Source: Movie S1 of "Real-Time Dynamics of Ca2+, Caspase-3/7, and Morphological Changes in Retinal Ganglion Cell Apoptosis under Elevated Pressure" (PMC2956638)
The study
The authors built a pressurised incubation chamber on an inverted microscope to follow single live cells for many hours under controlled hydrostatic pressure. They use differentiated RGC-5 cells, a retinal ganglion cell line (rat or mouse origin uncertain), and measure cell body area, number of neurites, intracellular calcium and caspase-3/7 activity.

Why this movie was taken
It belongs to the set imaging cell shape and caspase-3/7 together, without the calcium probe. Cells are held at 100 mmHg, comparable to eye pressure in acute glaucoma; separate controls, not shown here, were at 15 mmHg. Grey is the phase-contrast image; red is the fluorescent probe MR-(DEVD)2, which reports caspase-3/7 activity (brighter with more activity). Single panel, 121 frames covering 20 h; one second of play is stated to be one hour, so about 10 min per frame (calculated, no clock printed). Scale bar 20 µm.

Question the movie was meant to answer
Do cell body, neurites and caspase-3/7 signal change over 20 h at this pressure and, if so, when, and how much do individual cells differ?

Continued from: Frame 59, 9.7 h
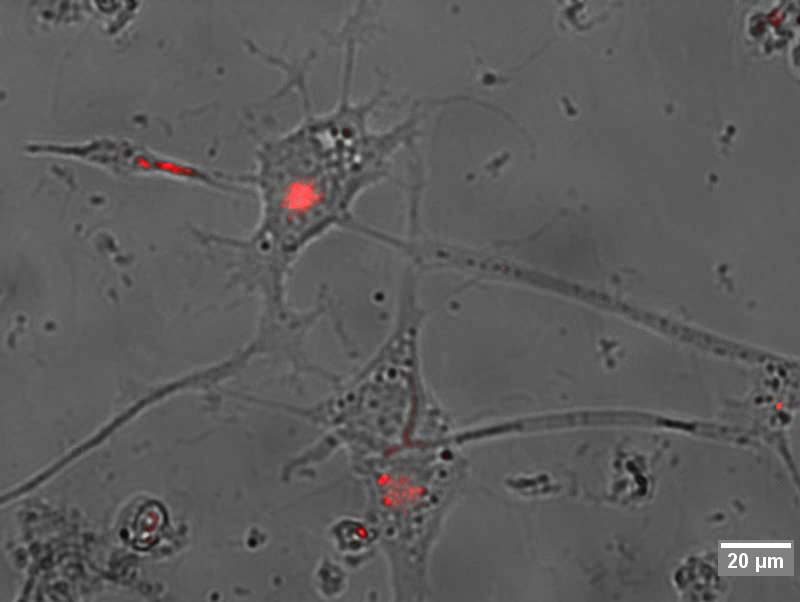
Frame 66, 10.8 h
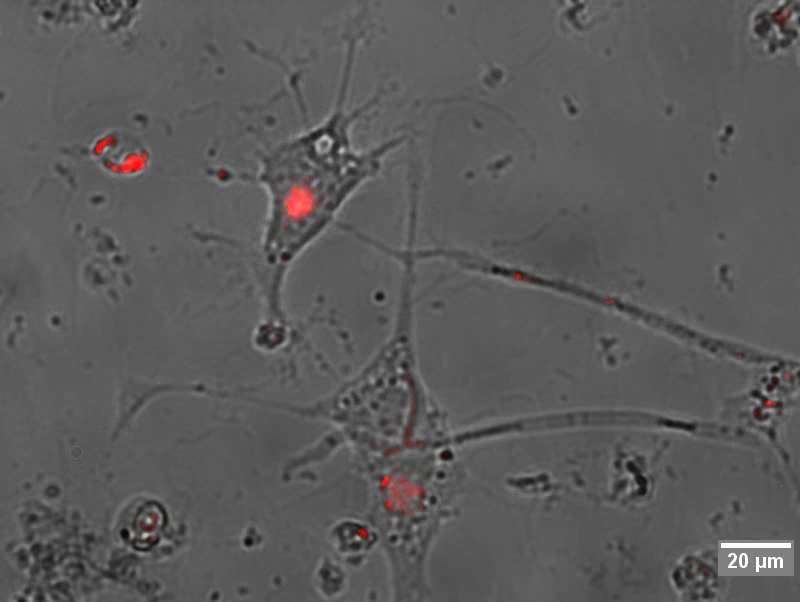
Two long processes fail in turn, by different routes. The crossing neurite's distal part comes apart: between 10.0 and 10.3 h its cytoplasm pulls into an oval, leaving a small bead near the upper cell on a fine thread. By 10.8 h the oval is a body about 14 µm across, with a clear centre and caspase-reporter puncta at the rim, like the earlier degenerating pieces. The tipward shift I called bulk redistribution now looks like the start of this breakup, probably cytoskeletal loss followed by swelling. Local caspase activity is possible, but concentrated dye could look the same. The remaining near part of the neurite thins and darkens by 10.8 h.

The upper cell's long lower process, the one along which reporter puncta ran earlier, then retracts: its far end moves in about 20 µm from 10.5 to 10.7 h, beads, and recoils roughly 60 µm further by 10.8 h into a granular bulb. This acceleration suggests adhesions giving way under stored tension. It recoils to the upper cell and leaves the central cell's thin left process in place, so it belonged to the upper cell. That body narrows, but its caspase mass neither spreads nor clearly brightens, and the body is not rounded.

The right-edge cell gains puncta; the central cell stays spread with its signal little changed.

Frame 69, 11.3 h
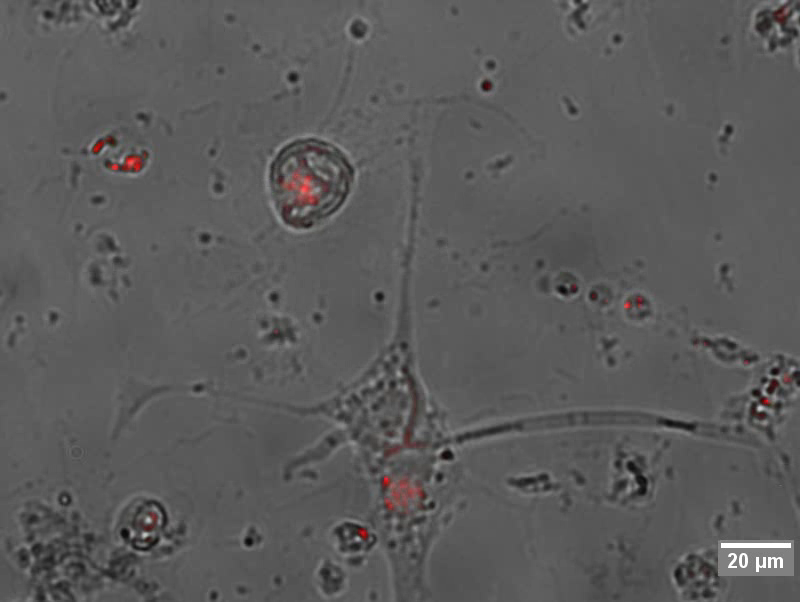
The upper cell abandons its adhesions and rounds up, probably entering the execution phase of apoptosis. By 11.0 h its body has contracted and the phase-bright pocket is gone; ten minutes later it is a sphere about 24 µm across, leaving behind fine fibres and the granular bulb of its lower process. Cortical actomyosin contraction with adhesion release fits this speed. As it rounds, the compact caspase mass breaks into scattered, weaker puncta, probably because the organelle cluster disperses in a thicker cell. Signal accumulated for about four hours before rounding, which supports apoptosis, but no final caspase surge is visible.

The rest of the crossing neurite, still joined to the right-edge cell, fails about an hour after its distal part broke up. It leaves the branch point by 11.2 h, turns granular, and by 11.3 h has fragmented into three caspase-punctate bodies and a ragged stump, probably through cytoskeletal breakdown. The neurite has thus come apart from its far end toward its soma, while that soma stays extended. The central cell stays spread, so vulnerability remains individual.

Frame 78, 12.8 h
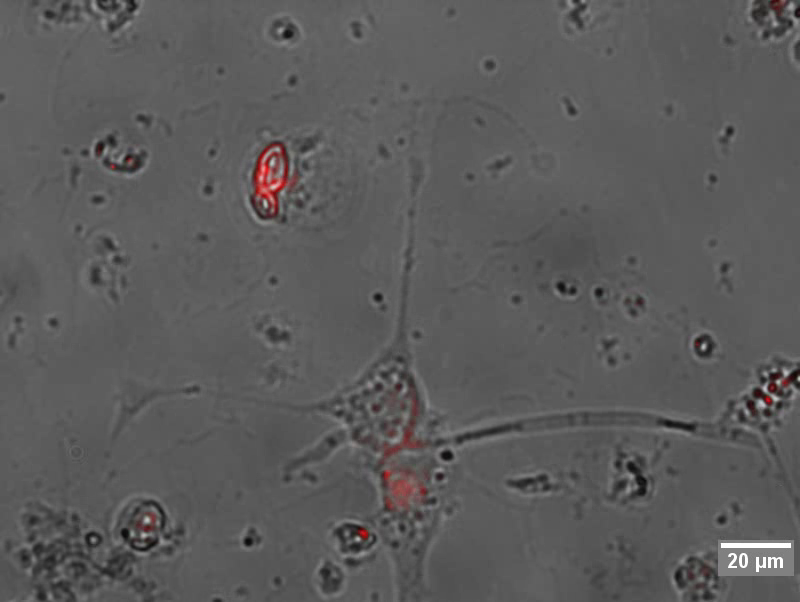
The upper cell goes through apoptotic execution: its cytoplasm condenses and splits into lobes as the caspase-3/7 signal surges. At 11.7 h the rounded cell is still about its former width when signal spreads through the dense cytoplasm, roughly tripling in ten minutes relative to the central cell's, while a clear dome swells on the opposite side. By 11.8 h the dense part has shrunk into two lobes, and from 12.0 h it is a sharp-edged remnant about 20 µm long and 10 µm wide, beside granules and a faint ghost of the dome. Actomyosin contraction and water loss probably drive the shrinkage, while the dome's membrane leaks. Condensation concentrates dye, but brightening began earlier, so fresh cleavage is likely. The surge thus followed rounding by about half an hour. Little then changes, fitting a dead remnant.

The right-edge cell's ragged neurite stump rounds into an isolated body by 11.5 h, and the detached neurite fragments dim, probably losing dye.

The central cell stays spread, but by 12.8 h weak signal appears through its upper body for the first time, beyond the lower cluster. Its ascending neurite also looks more beaded. Both may be early signs of weakening, although dye-filled organelles could account for the signal.

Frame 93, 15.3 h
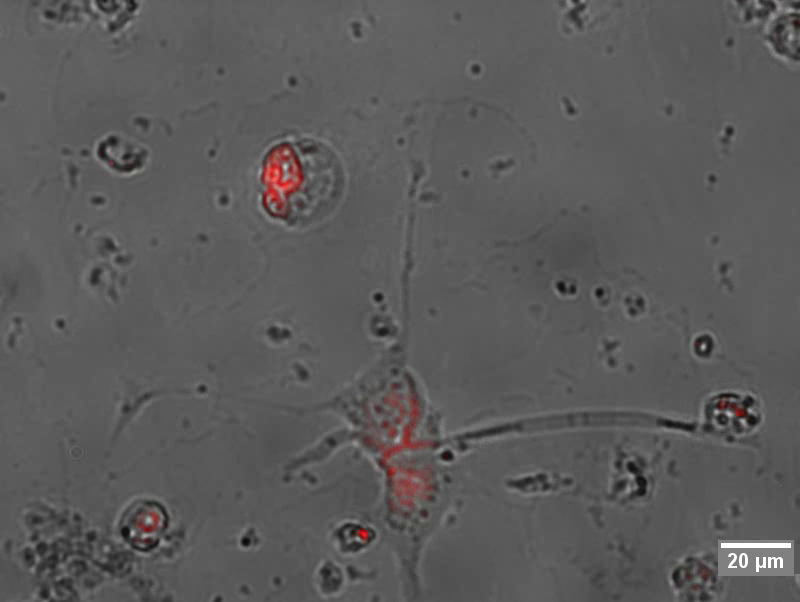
The right-edge cell lets go, rounds and blebs, as an apoptotic cell does. It is still drawn out at 14.0 h; by 14.3 h its downward process is gone and the soma is compact, and at 14.5 h it throws out round surface blebs. By 15.0 h these have subsided, and at 15.3 h it is a granular body about 15 µm across. Its neurite failed hours earlier, so the soma is the last part to let go, probably through cortical contraction after adhesion loss. Its caspase puncta stay bright through the blebbing, then dim by about half relative to the upper remnant. Existing puncta and blebbing support apoptosis; no surge is seen, and dye loss may explain the dimming.

In the central cell, caspase signal spreads further through the upper body, outlining dark vesicles, while its left corner and lower process narrow. Fresh cleavage or dye-filled organelles could explain this; its ascending and lower neurites still hold.

The upper remnant's ghost tightens from roughly 33 to 24 µm across and gains a sharper edge, mostly after 14.0 h. Its membrane therefore persists as an envelope, probably deflating, while the caspase signal fills the lobes; focus may add to both.

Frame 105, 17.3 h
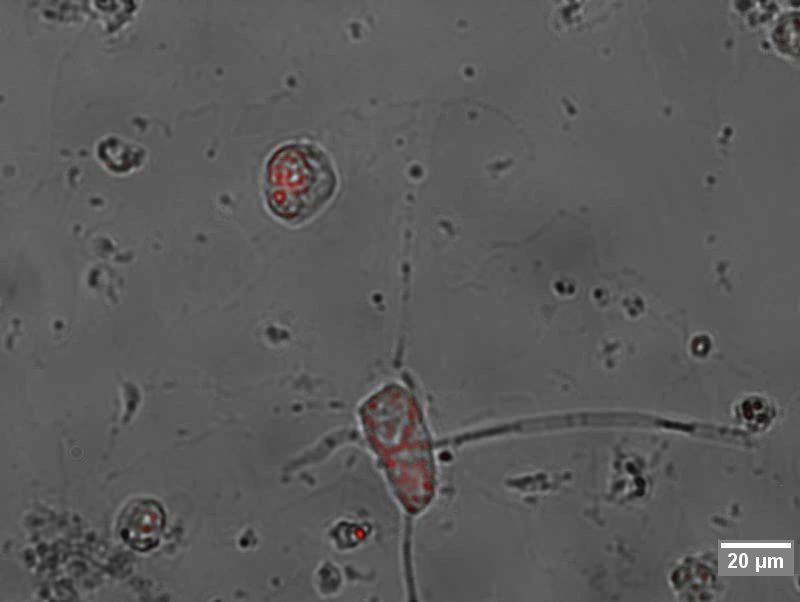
The central cell, the longest holdout, now probably enters apoptotic execution, and its thin neurites give way first. The left process beads by 16.0 h and is broken into separate dots by 16.7 h. The ascending neurite then beads along its length, leaving a rounded tip, as expected when microtubule support fails.

The soma stays spread until about 16.3 h, then contracts within an hour from roughly 50 to 37 µm long into a sharp-edged body. In other apoptotic cells, caspase cleavage of ROCK1 drives such forceful contraction [PMC8087448]. Caspase signal fills the soma between 16.5 and 16.7 h, rising about 1.5-fold relative to the upper remnant in ten minutes. Condensation could concentrate dye, but the hours of gradual spread beforehand make fresh cleavage likelier. The dimming at 17.3 h is shared with the upper remnant in the same proportion, so it reflects focus or illumination.

The thick, cross-barred right process neither beads nor shifts while the soma contracts over it. It has kept the same shape since early in the movie and moves only with the substrate, so it is probably a fibre under the cell rather than a neurite.

The upper remnant's envelope tightens onto its lobes, while the right-edge cell shrinks and loses most of its signal by 15.5 h, probably through dye leakage.

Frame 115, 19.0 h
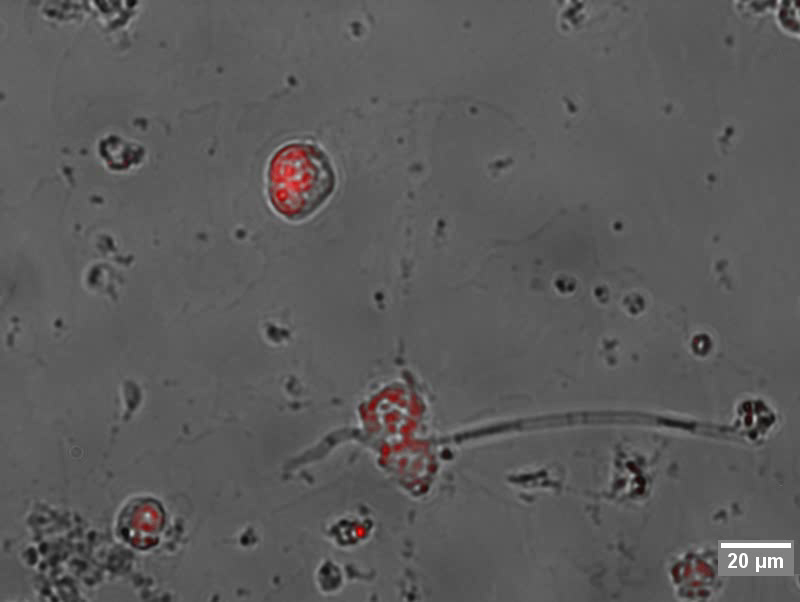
The central cell goes from contraction to what is probably lysis, and its lower process fails first. That process is smooth at 17.7 h, beads by 17.8 h, is broken into segments by 18.2 h and leaves only faint dots by 19.0 h, the same probable cytoskeletal failure seen in its thinner neurites.

The soma keeps a smooth, phase-bright edge until 18.5 h. Within the next ten minutes much of that edge is lost, the interior breaks into separate dark granules, and by 19.0 h the body is about 31 µm long and pinched into two lobes. Over the same ten minutes its caspase signal falls by about half relative to the upper remnant and does not recover. No rounded blebs are seen. Together these changes suggest that the plasma membrane has opened and dye has escaped. In other cells, unscavenged apoptotic cells reach such a lytic stage, secondary necrosis, through caspase-3 cleavage of DFNA5/gasdermin E [PMC5216131]; whether that happens here is unknown.

The signal that remains is patchy, in granules. It brightens at 19.0 h, but the long-dead upper remnant and other bodies brighten at the same time, so focus or illumination probably explains that rise.

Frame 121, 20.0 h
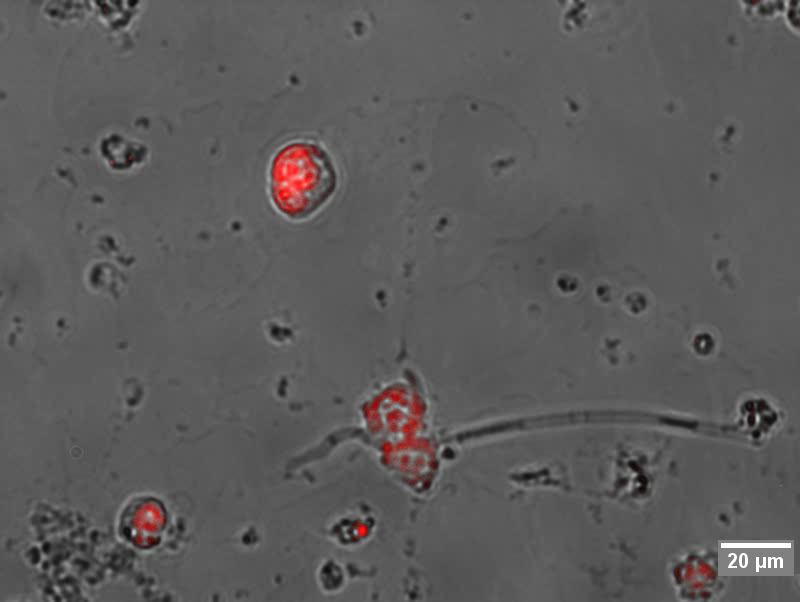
The central cell has stopped remodelling and is now probably a dead remnant. Its two knobby lobes keep their outline and a length of about 31 µm, so the breakdown that began after 18.5 h has ended without further splitting. Active blebbing needs ATP and a working actomyosin cortex, so the stillness probably means one or both have failed, as expected after the membrane opens. The cross-barred fibre beside it also stays fixed, which says nothing about the cell's state.

Caspase signal holds roughly steady until 19.7 h, then rises in two steps at 19.8 and 20.0 h, about doubling in the central cell, the lower-left body and the long-dead upper remnant alike. A rise shared in similar proportion by separate remnants points to focus or illumination rather than new cleavage.

Over 20 h these cells failed one at a time, from about 1 h to 17 h, usually with neurites going before the soma, and with clear caspase build-up in only some. That spread argues against simultaneous mechanical crushing, but without the 15 mmHg control this movie cannot attribute the deaths to pressure.

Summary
These adherent cells stay spread while adhesions, contractile actomyosin and microtubules balance one another. Here that balance fails cell by cell. The lower-left cell contracts at 1.0-1.2 h, loses its process by 1.8 h and balloons by 2.7 h, while the large right-hand cell draws its body back toward the edge of view and the other neighbours keep remodelling. Linked distal pieces brighten with caspase reporter, bleb at 3.8 h and go dark by 5.0 h. The upper cell gathers reporter from about 7 h, abandons its adhesions by 11.3 h, then condenses as signal surges at 11.7-11.8 h. The crossing neurite breaks up from its far end at 10.0-10.3 h, and its remainder, joined to the right-edge cell, fragments at 11.2-11.3 h; that soma rounds at 14.3 h, blebs at 14.5 h and loses its signal by 15.5 h. The central cell carries puncta from about 1.8 h; signal enters its upper body by 12.8 h, its thin neurites bead at 16-17 h, and its soma contracts after 16.3 h and probably lyses just after 18.5 h. Apoptosis is best supported in the upper and central cells, and by blebbing in the right-edge cell. Elsewhere, osmotic failure or trapped dye remains possible. By 20.0 h no spread soma remains in view.

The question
Partly. Bodies, neurites and caspase signal all change, and timing differs widely: body collapse begins near 1 h in the lower-left cell, 11 h in the upper cell, 14.3 h in the right-edge cell and 16.3 h in the central cell. The frames at 1.8, 11.3 and 20.0 h show this best. Neurites often fail before the soma. Caspase signal precedes rounding by about four hours in the upper cell, accumulates gradually in the central cell before a step at 16.5-16.7 h, and shows no surge in the right-edge cell. Only a few cells are visible, lysosomal dye affects the signal, and brightness swings shared by all bodies mean that only relative changes between cells can be trusted. Without the 15 mmHg control pressure cannot be named as the cause; in human retinal explants, 60 mmHg constant or 10-100 mmHg fluctuating pressure for up to 48 h caused no detectable loss of ganglion cells [PMC4312031].

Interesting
1. Reporter puncta appear in the central cell about 14 h before it contracts. This could be sublethal caspase activity or dye in lysosomes (moderate confidence that early puncta do not mark imminent death). LysoTracker, a caspase inhibitor and a FRET caspase sensor would separate these.

2. Membrane failure may cost signal in dying cells. The distal body loses about 60% of its signal as it blebs, and the central cell about half, relative to the upper remnant, as its sharp edge disappears; the upper remnant keeps an envelope and its signal. A dim body may therefore be past its caspase peak, not before it (moderate confidence). Propidium iodide and a membrane dye beside the reporter, with and without caspase inhibition, would test this.

3. The central cell's thick right process, the dark rod crossing the cell and a short piece on its other side keep the same shape and cross-bars, and move only with the substrate, while the true neurites bead and the soma contracts over them. I had treated the process as a neurite; it is probably a fibre beneath the cell (moderate to high confidence). Reporter signal lights it only where the cell covers it. Counting it would overstate neurite survival. Membrane and tubulin labels would decide.

